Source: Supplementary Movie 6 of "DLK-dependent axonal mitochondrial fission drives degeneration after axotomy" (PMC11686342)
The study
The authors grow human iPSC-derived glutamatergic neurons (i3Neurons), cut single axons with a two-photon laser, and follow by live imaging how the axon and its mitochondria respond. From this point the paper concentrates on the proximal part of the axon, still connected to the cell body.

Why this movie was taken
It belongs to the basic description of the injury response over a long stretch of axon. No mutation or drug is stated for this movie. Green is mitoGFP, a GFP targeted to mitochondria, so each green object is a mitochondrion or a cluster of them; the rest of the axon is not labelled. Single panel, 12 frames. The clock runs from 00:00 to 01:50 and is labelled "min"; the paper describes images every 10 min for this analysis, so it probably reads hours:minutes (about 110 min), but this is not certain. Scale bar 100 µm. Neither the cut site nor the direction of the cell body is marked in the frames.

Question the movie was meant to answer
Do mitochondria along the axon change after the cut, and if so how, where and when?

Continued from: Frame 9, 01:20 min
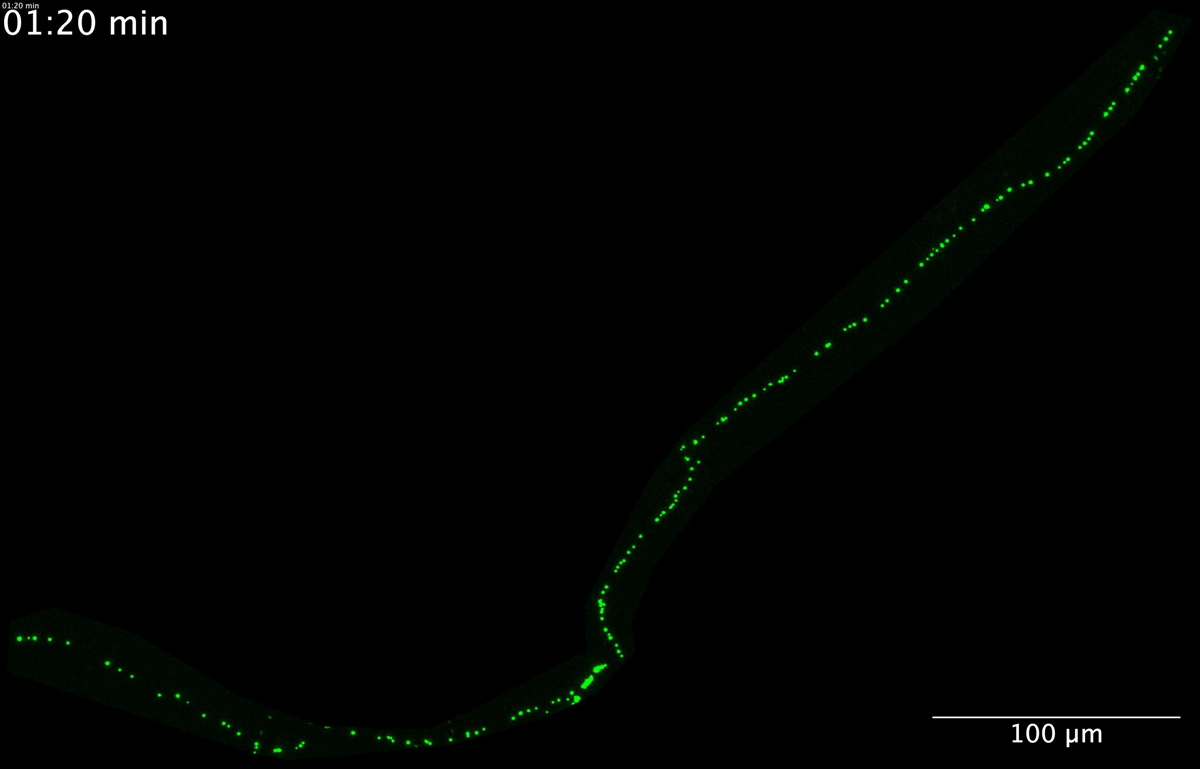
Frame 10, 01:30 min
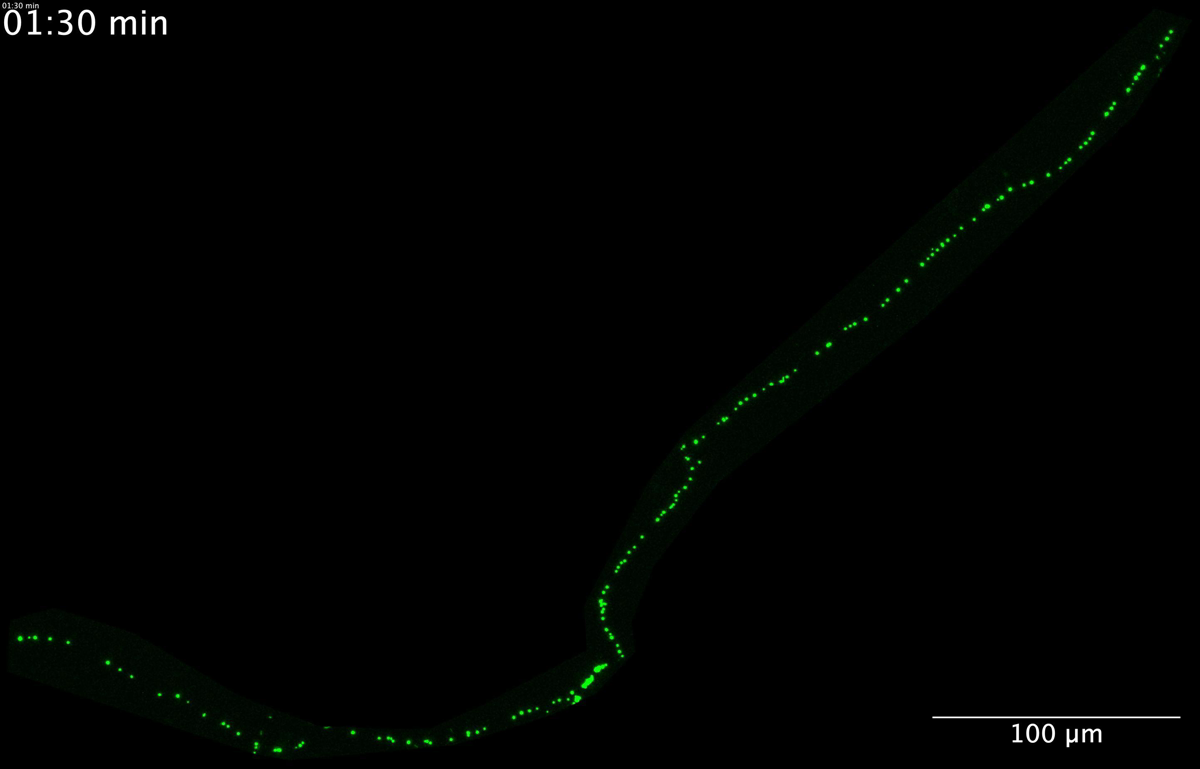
The axon's mitochondria stay fragmented and in place for another interval. Each dot along the steep stretch past the sharp bend can be matched to its earlier position, close pairs have neither joined nor separated further, and the thick cluster keeps its outline. The last mitochondria to fragment have now stayed short for about 50 minutes, and the first for at least 90, if the clock reads hours:minutes.

In other neurons, mitochondria that round up during a calcium overload can regain their length once calcium falls, but after spinal cord injury in rats axonal mitochondria take days to weeks to lengthen again (PMC8209475). Here, even the end with the longest time to recover shows no such reversal, so either the triggering condition persists, fusion stays suppressed, or recovery needs longer than this movie has run.

At the dotted end recovery may no longer be possible, because the axon around these mitochondria is failing. In the companion movie of this same axon, the axon-filling label is essentially gone between mitochondria over the first 200 µm, and past the bend it has dimmed to between a third and a half of its starting level and become uneven. MitoGFP spots outlasting the fill are a reminder that retained matrix GFP reports neither a living axon nor a working mitochondrion.

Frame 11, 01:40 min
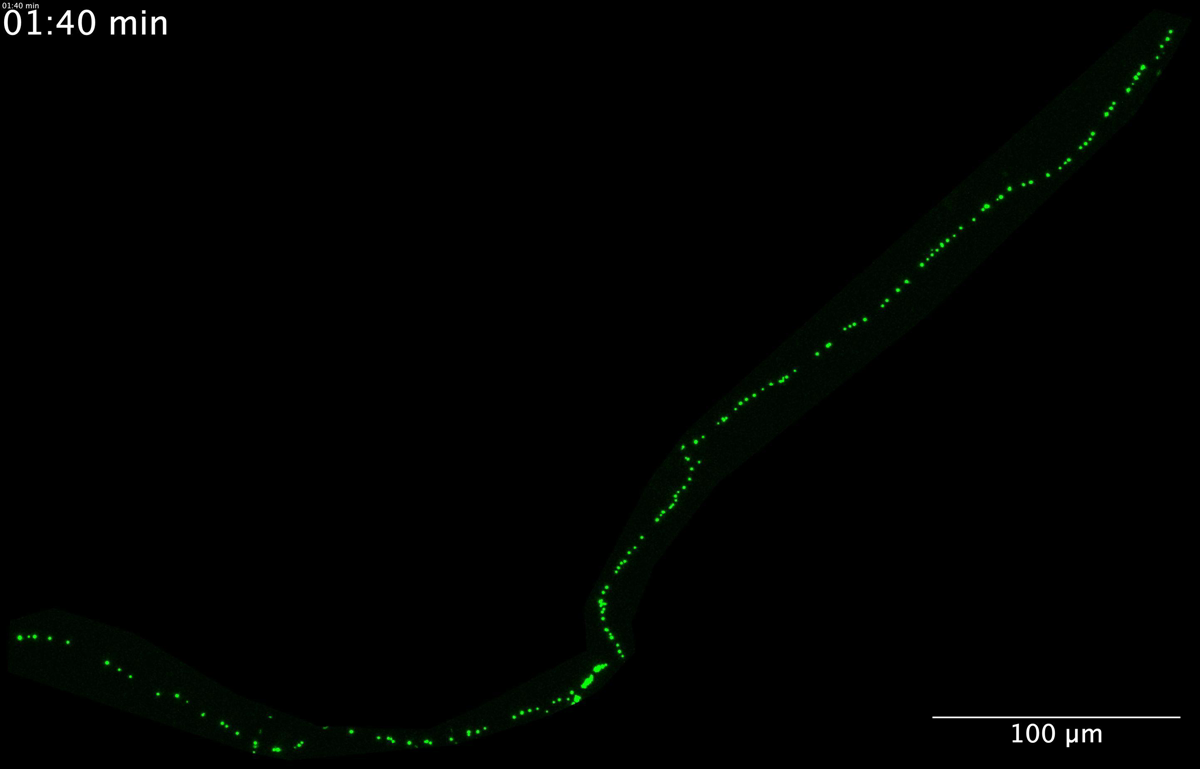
The axon's mitochondria remain fragmented and in place, with no visible division, rejoining or loss. Even tight pairs and triplets past the sharp bend keep the same arrangement, and the thick cluster is unchanged. The last fragments to form have now stayed short for about an hour, if the clock reads hours:minutes.

The axon is also not being visibly restocked. The empty intervals between groups of dots stay empty, and no elongated mitochondrion has arrived from outside the imaged stretch. One that passed through between frames would be missed, but none has settled and stayed. Repair by delivery of fresh mitochondria is therefore not apparent here.

The mitochondria show no second wave of change, but the axon holding them does. In the companion movie of this same axon, the axon-filling label now drops steeply for about 200 µm past the sharp bend, to roughly a fifth of its starting level or less, leaving spots mainly where mitochondria sit, while farther on a third to a half remains. Bleaching alone should dim the whole stretch alike, so this order favours axon breakdown or leakage advancing from the dotted end, long after the mitochondria divided. The spots may be beads around mitochondria or some mitoGFP signal leaking into that channel. Fission could contribute to the decline or only share its cause.

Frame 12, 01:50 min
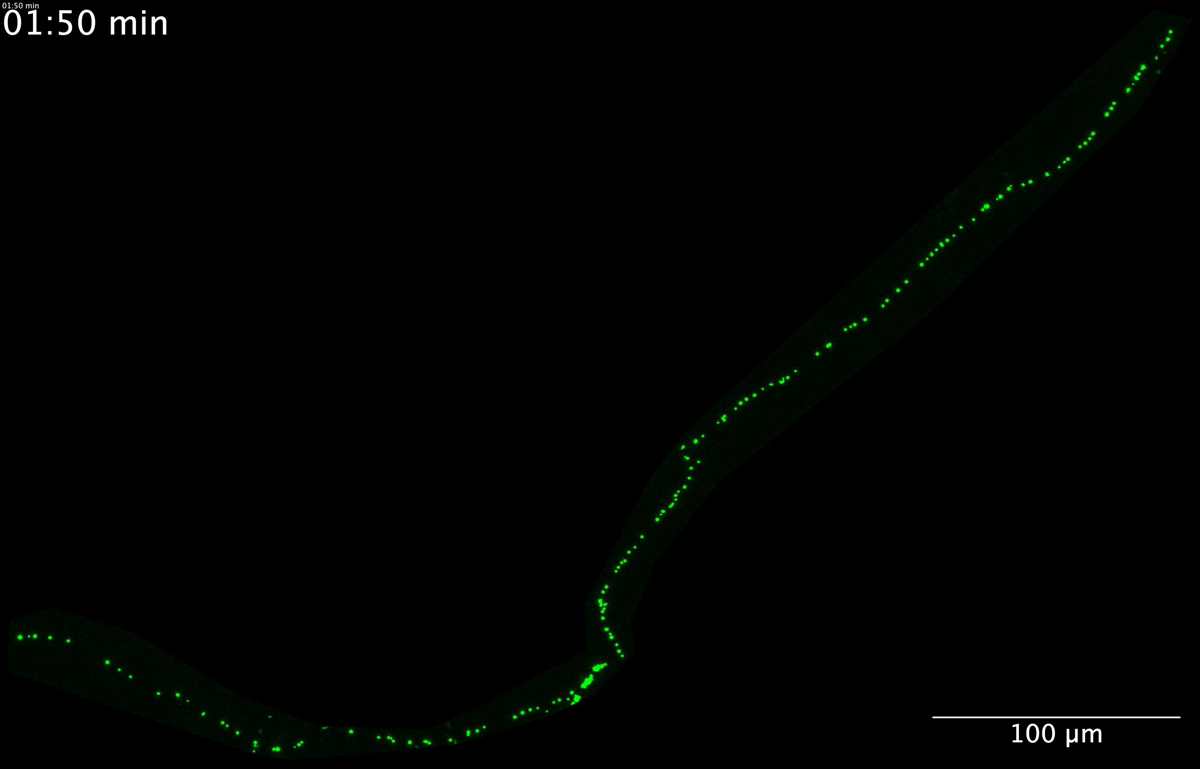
The axon's mitochondria end the movie as they have been since about 00:40: short, separate and parked. Fragments on both sides of the sharp bend match their positions at 01:40, with no convincing division, rejoining or loss, and the thick cluster persists as two lumps.

Within this axon, the answer to the question is a fast, directional change followed by a lasting state. Rods fragmented in place from the dotted end to the far end within about 30 to 40 minutes, then stayed short for at least 70, if the clock reads hours:minutes. Light damage from imaging would probably affect the whole stretch at once, so the moving front favours a signal spreading from the cut. The authors label this wave retrograde, which puts the cell body beyond the far end. Calcium-triggered, Drp1-dependent fission remains a good candidate, but neither was labelled.

The stable dots now lie in an axon that is failing. In the companion movie of this same axon, the axon-filling label between mitochondria has fallen to about a tenth of its starting level or less over the first 450 µm and to a quarter or a third at the far end. Mitochondrial fission therefore came well before the loss of axon integrity along the whole stretch. That order fits fission as an early step in degeneration, but does not prove that it causes it.

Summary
In a healthy axon, mitochondria supply ATP and buffer calcium, and the balance of fusion and fission sets their length. At 00:00, most of this roughly 600 µm of human axon holds elongated mitochondria, but those at one end are already short dots. Fragmentation then spreads from that end, in the direction the authors call retrograde. By 00:10 it covers about 90 µm more, by 00:20 nearly everything except the last 50 µm, and by 00:30 it reaches the far end, where joined beads separate by 00:40. The mitochondria break up within their old outlines, so they constrict or divide in place rather than move away. From 00:40 to 01:50 the fragments stay short and nearly stationary, with no visible re-fusion, restocking or widespread loss. The axon does not stay stable: the study's companion movie of this same axon shows an axon-filling label (probably cytoplasmic mApple) failing in the same direction, largely lost over the first 100 µm by 00:30, the first 200 µm by about 01:00, and most of the rest between 01:30 and 01:50. Calcium entering at the cut and activating Drp1-dependent fission could drive the first wave, but neither was labelled. MitoGFP shows shape and position, not respiration. Times assume hours:minutes; the study's faster movies, marked "sec", read minutes:seconds, which supports this.

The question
Yes, the mitochondria change: rods become short, round fragments along the whole imaged axon. The change starts at or beyond the already dotted end, crosses the field within about 30 to 40 minutes, and lasts to the end of the movie. Frames 00:00 to 00:30 show the spread, 00:40 the last separations, and 00:50 to 01:50 the lasting state. The movie answers "how" and "when" clearly for shape, but "where" only partly, because the cut, the cell body and the outer limit of the response are not visible. In other axons of the study, mitochondria within about 130 µm of the cut fragment within 3 to 5 minutes, so the dotted end had probably fragmented before this recording began. One axon without an uninjured control or pre-injury frames makes the cut the likely cause here, not a proven one.

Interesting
First, fission comes before axon failure. Near 200 µm from the dotted end mitochondria divide by 00:10 but the axon's fill is not lost until about 01:00; at the far end the gap is over an hour. Confidence in the order is good, in causation low. Blocking Drp1 after the cut and following an axon fill would test whether fission is needed for degeneration.

Second, the front does not slow with distance: about 9, then 37 µm per minute over two intervals. In the study's calcium movie, calcium rises along about 160 µm within 5 seconds, so a slow calcium front is not the obvious cause, at least near the cut. Mitochondria may respond to lasting calcium after a delay, or a self-renewing signal may carry the change farther. Confidence is moderate. Imaging calcium and mitoGFP together every few seconds over the whole length would test this.

Third, fragments a micron or two apart stay separate for over an hour. Fusion may be suppressed, docked fragments may never touch, or the failing axon may no longer support either. Each stretch also lost roughly a fifth to a third of its mitoGFP signal while fragmenting, which rounding could explain, or some loss or acidification of the matrix. Photoactivating matrix GFP in single fragments and TMRM for membrane potential would separate these.

